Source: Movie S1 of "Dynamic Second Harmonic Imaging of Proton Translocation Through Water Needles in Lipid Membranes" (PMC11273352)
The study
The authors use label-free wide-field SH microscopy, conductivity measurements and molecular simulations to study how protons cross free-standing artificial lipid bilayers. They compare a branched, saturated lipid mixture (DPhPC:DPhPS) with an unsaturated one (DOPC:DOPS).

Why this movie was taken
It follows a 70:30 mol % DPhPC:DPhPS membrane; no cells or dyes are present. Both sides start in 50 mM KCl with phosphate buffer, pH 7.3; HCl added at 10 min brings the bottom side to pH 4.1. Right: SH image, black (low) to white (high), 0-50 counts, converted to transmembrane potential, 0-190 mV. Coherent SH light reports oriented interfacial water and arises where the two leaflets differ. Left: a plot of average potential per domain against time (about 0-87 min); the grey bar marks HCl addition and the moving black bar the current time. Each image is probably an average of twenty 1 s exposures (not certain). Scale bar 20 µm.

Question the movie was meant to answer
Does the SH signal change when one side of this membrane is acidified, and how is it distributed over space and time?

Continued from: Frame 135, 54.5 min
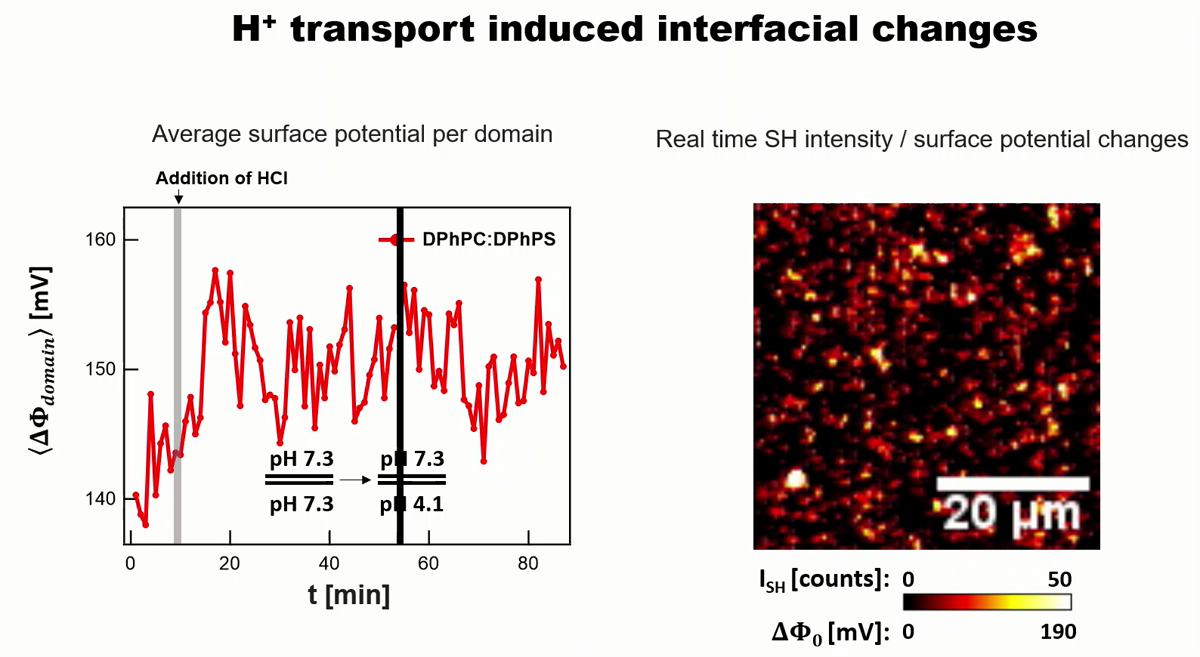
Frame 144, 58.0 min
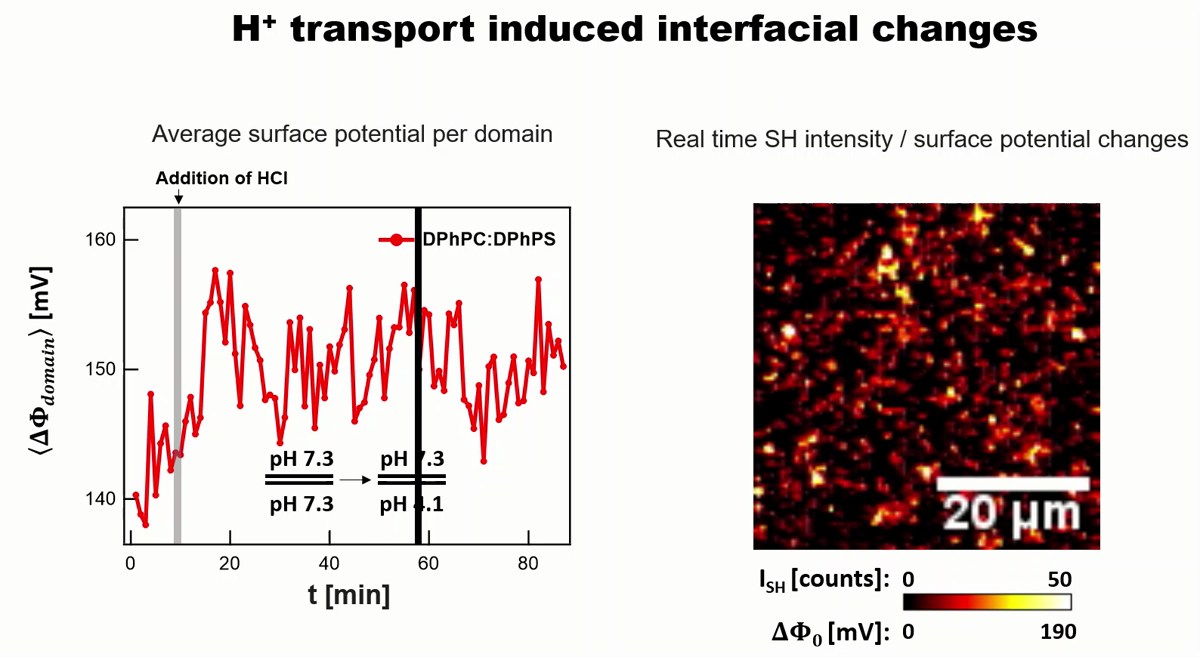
The acidified bilayer returns almost to its strongest imbalance, about 45 min after HCl. The domain average reaches about 156 mV at 55 and again at 57 min, dipping to 153 mV between, then falls to about 150 mV by 58 min. Patches of oriented water cover about 12-14% of the bilayer through most of this, close to the 16% of the first strong response. Near-peak values this late suggest that the pH gradient has not run down enough to abolish the leaflet asymmetry, though the single 3-6 mV swings are ordinary fluctuation and no proof of proton crossing.

Rounded, saturated spots about 2.4 µm across appear in three successive views, at 55.7, 56.1 and 56.4 min, each about 9-13 µm from the last, and the third has two smaller companions. One lipid aggregate could diffuse that far in 25 s, but steady drift during a roughly 20 s average should smear it. A passing group of aggregates or brief leaflet asymmetries therefore seem more likely, though quick hops are possible.

At 58.0 min, patches of oriented water gather into a loose cluster several micrometres long in a field that is still crowded, so the lower average at that minute does not mean a quieter membrane.

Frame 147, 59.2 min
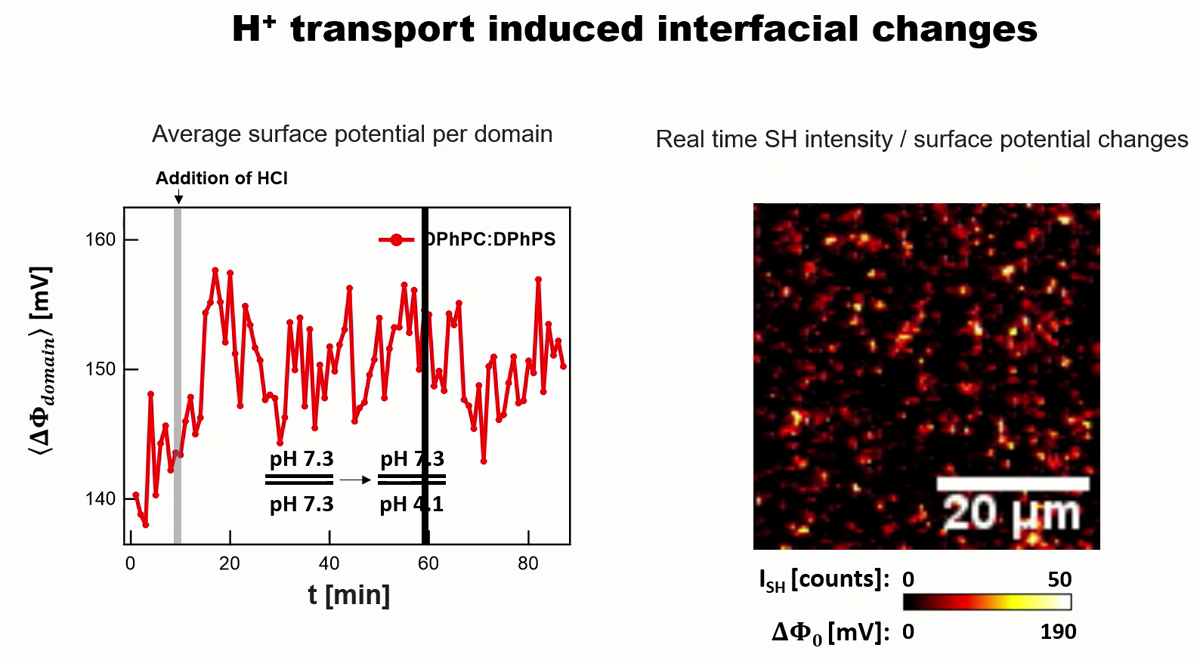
The acidified bilayer briefly quietens. At 58.0 and 58.4 min patches of oriented water cover about 14% of the membrane, partly saturated; at 59.2 min only about 7%, as small, separate spots with wide near-zero gaps, little more than before HCl. The domain average moves the other way, from about 150 mV at 58 min to 154 mV at 59 min. Since the field also reached its low a minute or two after the 22 and 30 min lows of the average, the thin field may belong to the 58 min dip; the images and the plot need not match to the minute.

More of the bilayer therefore has balanced leaflets for a moment, perhaps because PS charge and its counterions are more evenly matched across these areas, though a slight loss of focus or laser overlap could also dim the field. The remaining patches are about as bright as before. One sparse view this abrupt is too short for the pH gradient to have run down.

The loose cluster at 58.0 min has dispersed by 58.4 min, when a smaller one appears elsewhere; that too is gone by 59.2 min, so local asymmetries still turn over from one view to the next.

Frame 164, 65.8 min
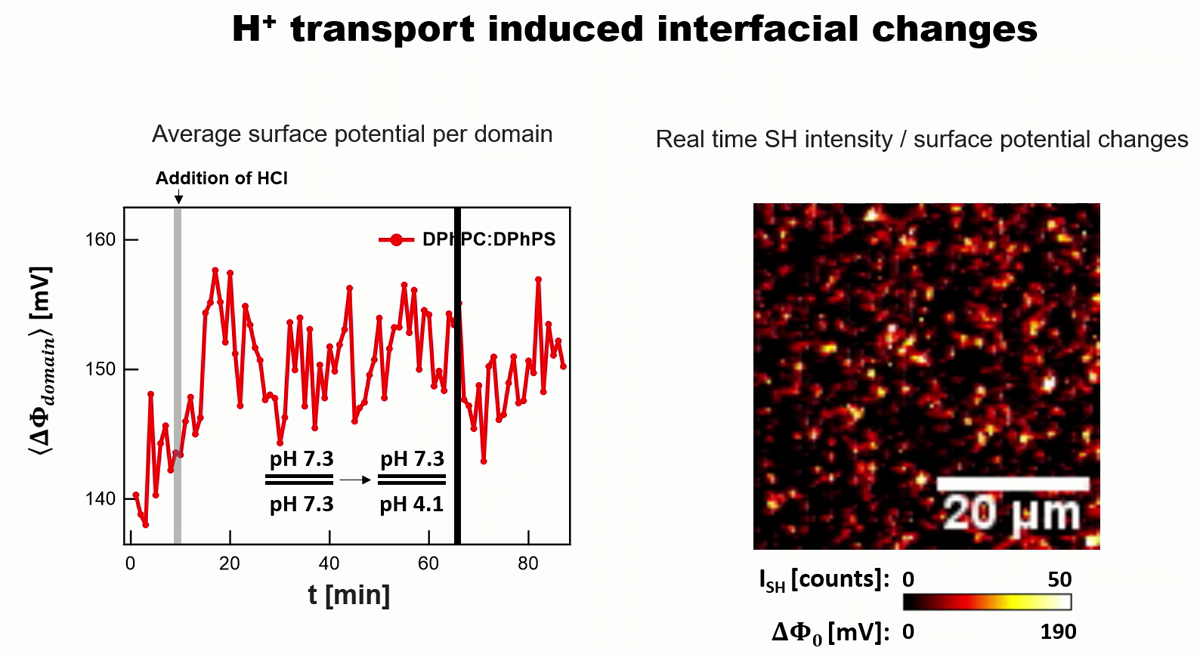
The acidified bilayer loses part of its imbalance and regains it: the domain average drops from about 154 mV at 60 min to 149 mV at 61, stays at 148-150 mV to 63, then recovers to about 154 mV by 64. The membrane does much the same: patches of oriented water, back to 13% of the bilayer by 60.0 min, cover only 9-10% at 61.9-62.7 min and 12% again by 63.1-63.5 min. They are dense at 65.8 min, at about 13%. Rebounding without more acid, 55 min after HCl, again suggests that the share of unbalanced membrane fluctuates while a pH gradient remains, though scatter and focus could contribute.

Rounded, saturated spots about 2-2.5 µm across appear singly at 60.4 and 61.1 min and as a pair about 12 µm apart at 63.5 min. Most are gone in the next view, but the one at 61.1 min leaves a smaller spot within about 1 µm of its place at 61.5 min, and one of the 63.5 min pair lies about 2 µm from there. A lingering aggregate or a site that renews its asymmetry could explain this; by 61.9 min the spot itself is gone. These spots appear both as the average falls and as it recovers, so they do not set it.

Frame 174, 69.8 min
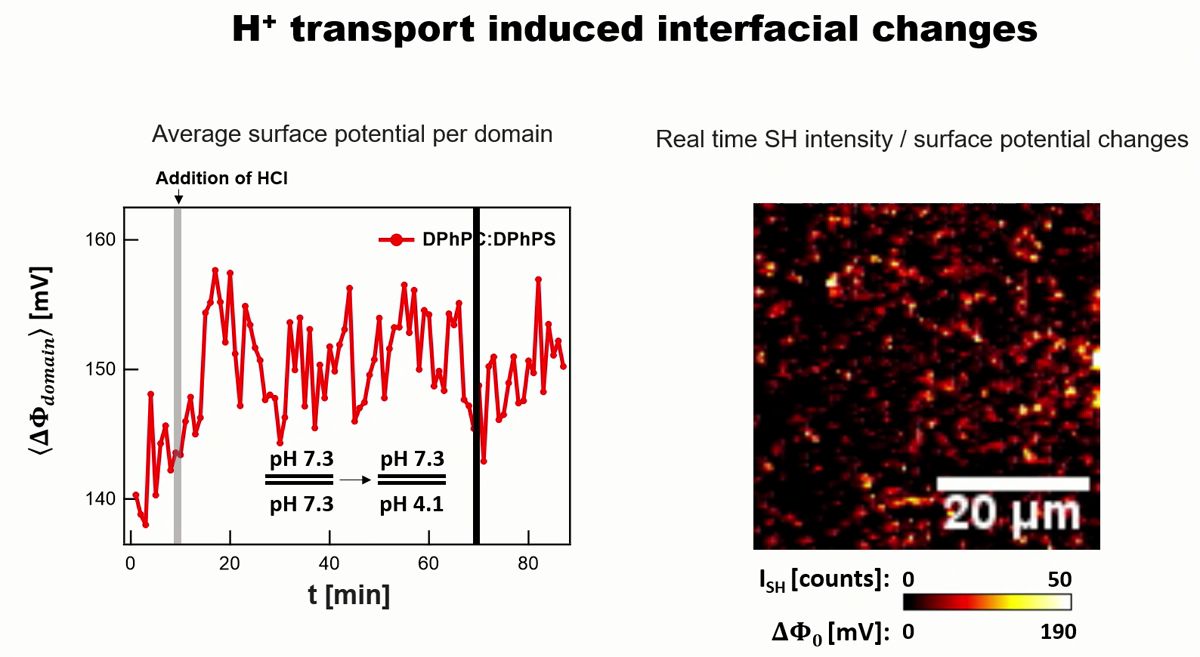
The acidified bilayer loses most of its raised average in one step: it falls from about 155 mV at 66 min to 148 mV at 67, then more slowly to about 145 mV by 69, inside the pre-HCl range. The membrane thins more gradually: patches of oriented water cover about 12-13% of the bilayer at 65.8-67.0 min, 9-10% from 67.8 min and about 8% by 69.8 min, still above the 5-6% before HCl. Individual patches keep their brightness, so fewer areas are unbalanced at a time. Protons reaching the upper side or PS charge becoming better matched between leaflets could cause this, but so abrupt a step in the average fits poorly with gradual gradient rundown, and the similar low at 30 min recovered. Later points must decide; loss of focus could also thin the field.

A saturated cluster about 2.5 µm across, with a smaller spot about 18 µm away, appears at 67.8 min, after the drop, and neither is there in the next view. Even strong local asymmetry, or a passing lipid aggregate, does not restore the average.

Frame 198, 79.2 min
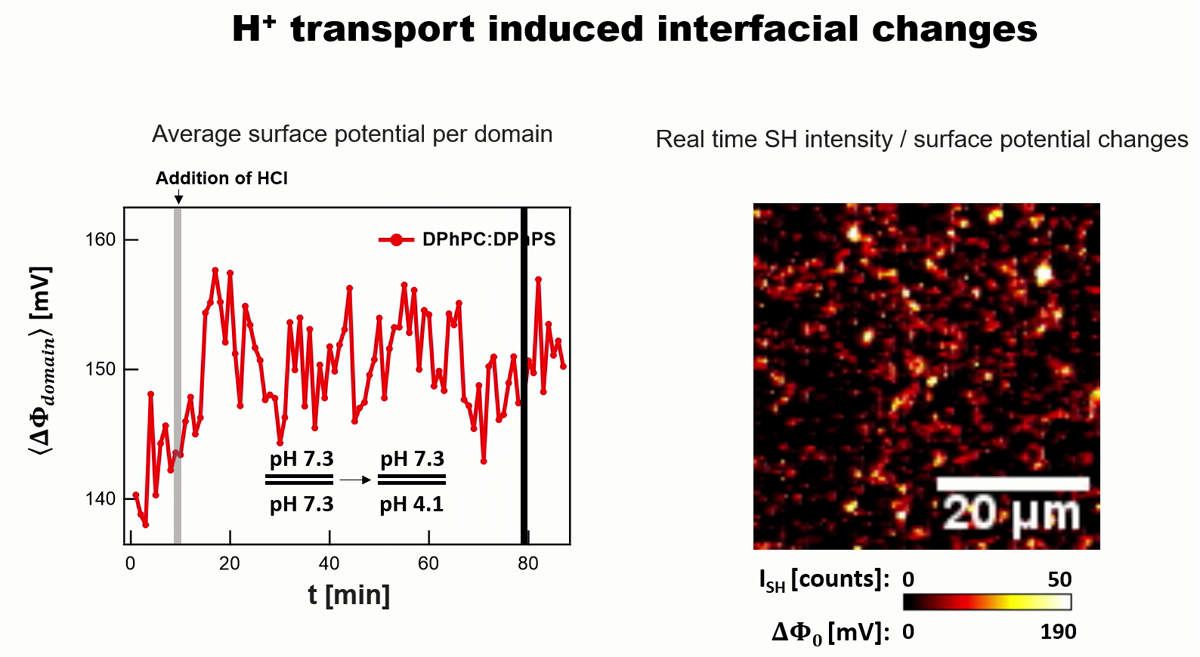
The acidified bilayer passes through its quietest spell since the acid response and then recovers much of its imbalance. The domain average swings from about 149 mV at 70 min to 143 at 71, its lowest since the response, then reaches 151 by 73, falls to 146, returns to 151 at 77, and is about 147-148 by 79. Patches of oriented water reach their low a little later: they cover about 9% of the bilayer at 71.3 min, only 6-7% at 72.9-74.5 min, barely above the level before HCl, then 11-12% by 77-79 min. The quiet is uneven, with one corner of the membrane back at its pre-HCl signal while most of the field stays higher. Recovery without more acid argues against an abrupt loss of the gradient at 67 min. The lower peaks, near 151 rather than 155-157 mV, leave room for slow rundown, perhaps protons reaching the upper leaflet; ordinary fluctuation or focus drift could also explain them.

Rounded, saturated spots about 2 µm across keep appearing, for example at 70.9, 72.5, 73.3 and 76.4 min and as pairs at 77.2 and 79.2 min, including in the sparsest fields. They therefore do not follow the patch cover, which fits passing lipid aggregates better than local proton-PS clustering.

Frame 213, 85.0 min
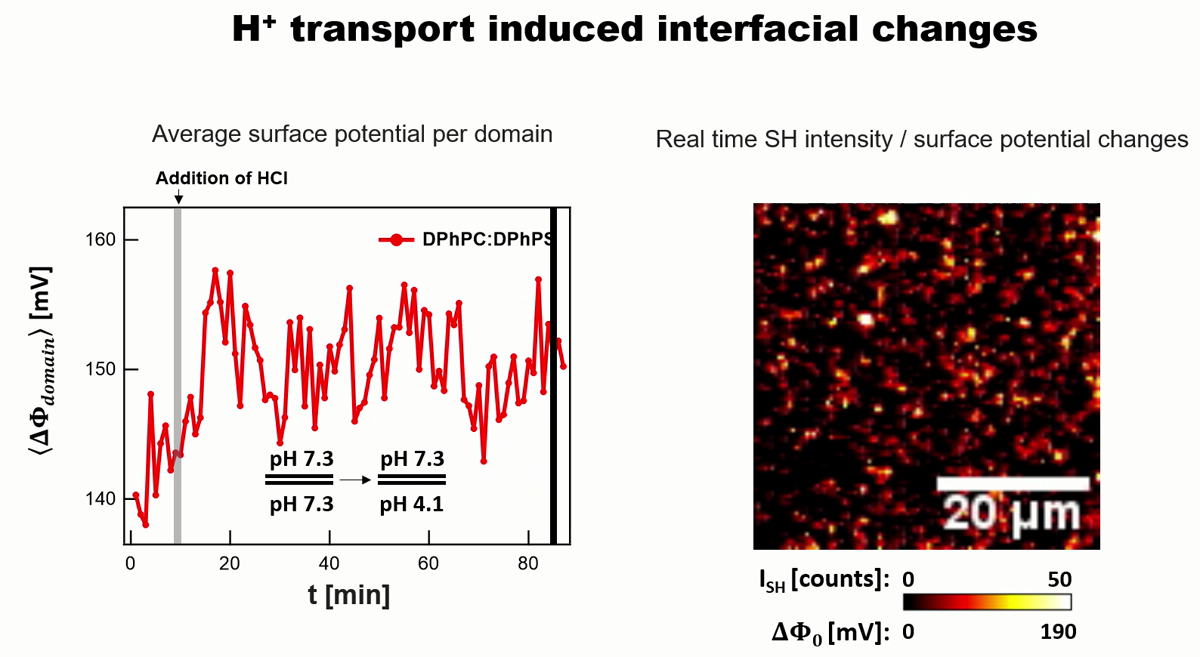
The acidified bilayer can still reach nearly its strongest average 72 min after HCl: it climbs from about 147 mV at 79 min to 150 mV at 80-81, jumps to 157 mV at 82, drops to 148 mV at 83, then lies near 151-153 mV by 84-85. Patches of oriented water cover 9-14% of the bilayer, about twice the level before HCl, so the quiet spell at 73-74 min was no lasting rundown of the pH gradient. The 157 mV peak is a single point, and the field is similarly patchy at 81.9 and 83.1 min, about 11% cover each, so that jump is probably scatter or brief fluctuation; it is too quick for bulk proton exchange.

Saturated spots are frequent and still brief. Three appear at 80.3 min and are gone by 81.1, before the peak, and a larger one, about 2.3 µm across, at 84.3 min is gone by 85.0. Passing lipid aggregates or brief proton-PS clustering remain possible. The acid response is therefore a raised, noisy level of imbalance spread over the membrane in changing patches; it does not by itself show where protons cross.

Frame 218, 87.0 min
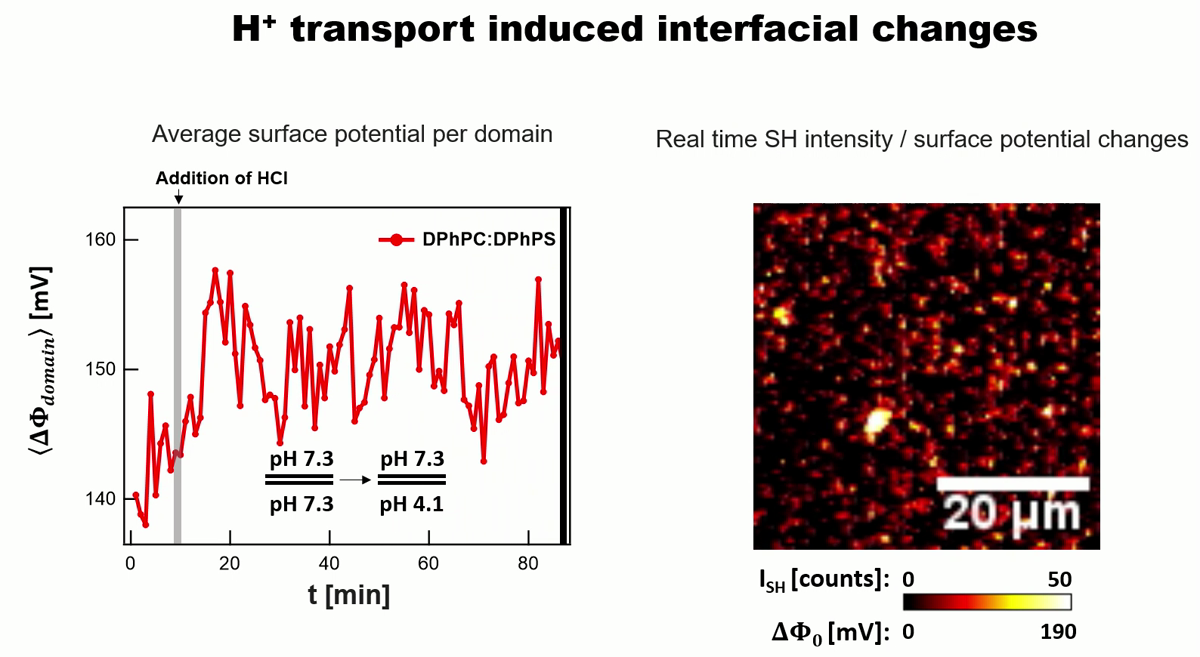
The acidified bilayer ends the recording with its imbalance still raised: the domain average stays near 150-152 mV from 85 to 87 min, against a typical 142 mV before HCl, and patches of oriented water cover 11-14% of the bilayer against 5-6%. About 77 min after acid, the leaflets have not visibly returned to balance, so the pH gradient has probably not fully run down.

The asymmetry remains patchy. A loose string of oriented water roughly 10 µm long stands out at 86.6 min, where patches had gathered since 85.4, and fades by 87.0; repeated PS or proton enrichment could favour that strip, as could uneven illumination. A saturated cluster about 3 µm long then appears elsewhere, where signal had been weak 25 s before. It may be a passing lipid aggregate or strong proton-PS clustering.

Overall, acidification was followed by roughly twice as many unbalanced areas across the whole field, fluctuating and short-lived, with little change in the strength of each. The short baseline, with a slight upward drift, and the lack of an acid-free control in this recording limit how firmly protons can be credited, and the signal does not map their crossings.

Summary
This protein-free bilayer separates two salt solutions, and charged PS headgroups orient water on each face. Matching leaflets cancel in SH, so signal marks local imbalance. Before HCl, micrometre-sized patches already flickered over 5-6% of the membrane, with a domain average of 138-148 mV. After acid reached the lower side, both stayed near those levels for 4-5 min. The average then climbed to about 158 mV by 17 min, and patches multiplied across the whole field, to 16% by 20 min, with little change in their brightness. Protons probably neutralised lower-leaflet PS and weakened cancellation; entry into the bilayer may add to this.

The raised level then fluctuated around 150 mV and 9-13% patch cover, with quiet spells near 31-33 and 73-74 min and near-full recoveries. It ended at 150-152 mV and about 12%, so the pH gradient probably persisted. Patches shared almost no pattern from one view to the next. Over several minutes their cover followed the average; minute by minute, and for the brightest spots, the match was poor.

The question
Yes, within limits. The SH signal rises by about half after one-sided acidification and stays noisily raised to 87 min; the plot shows it, and so do the images at 2.0, 20.4, 58.0 and 87.0 min. In space it is a field-wide increase in changing patches, with every part of the membrane gaining. A faint even lift under the patches cannot be excluded: with intensity scaling as potential squared, a uniform 30 mV would give only one or two counts. The companion recording of an unsaturated DOPC:DOPS membrane also rises 3-4 min after HCl but decays to its starting level by about 75-80 min. That makes acid, and not drift, the likelier cause in both, and suggests that the branched membrane holds its asymmetry longer, as slower proton leakage would predict. Each is one membrane without an acid-free control, and illumination or focus also affects the signal. The signal cannot separate PS titration from proton crossing or locate crossings.

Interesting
1. Acid adds patches without making each much brighter. Cover doubles while mean brightness within patches rises about 5%. This could mean more sites of one-sided PS protonation, or a small even lift that pushes weak fluctuations into view. Fairly sure of the measurement, unsure of the cause. Test: unclipped single-exposure data compared with a noise model, varying PS content and final pH.

2. Two regions several micrometres across recurred, at about 22-30 min and 46-50 min, two to five times brighter than the field at their peaks. In other work, water domains lose memory within a second [PMC13507475, PMC9814626], so something slower probably renews activity there, such as PS enrichment, a trapped aggregate or membrane irregularity. Moderately sure for 46-50 min, less for the other. Test: shift the membrane relative to the beam and see which the site follows.

3. Rounded, saturated spots mostly 1.5-2.5 µm across, once 4-5 µm, appear before and after acid and in the DOPC:DOPS recording, and mostly vanish within 25 s. They become more frequent after acid here but occur in sparse fields too. Passing lipid aggregates are the simplest reading; strong proton-PS clusters remain possible. Test: add trace fluorescent lipid, image faster, and compare acid-free and PS-free membranes.

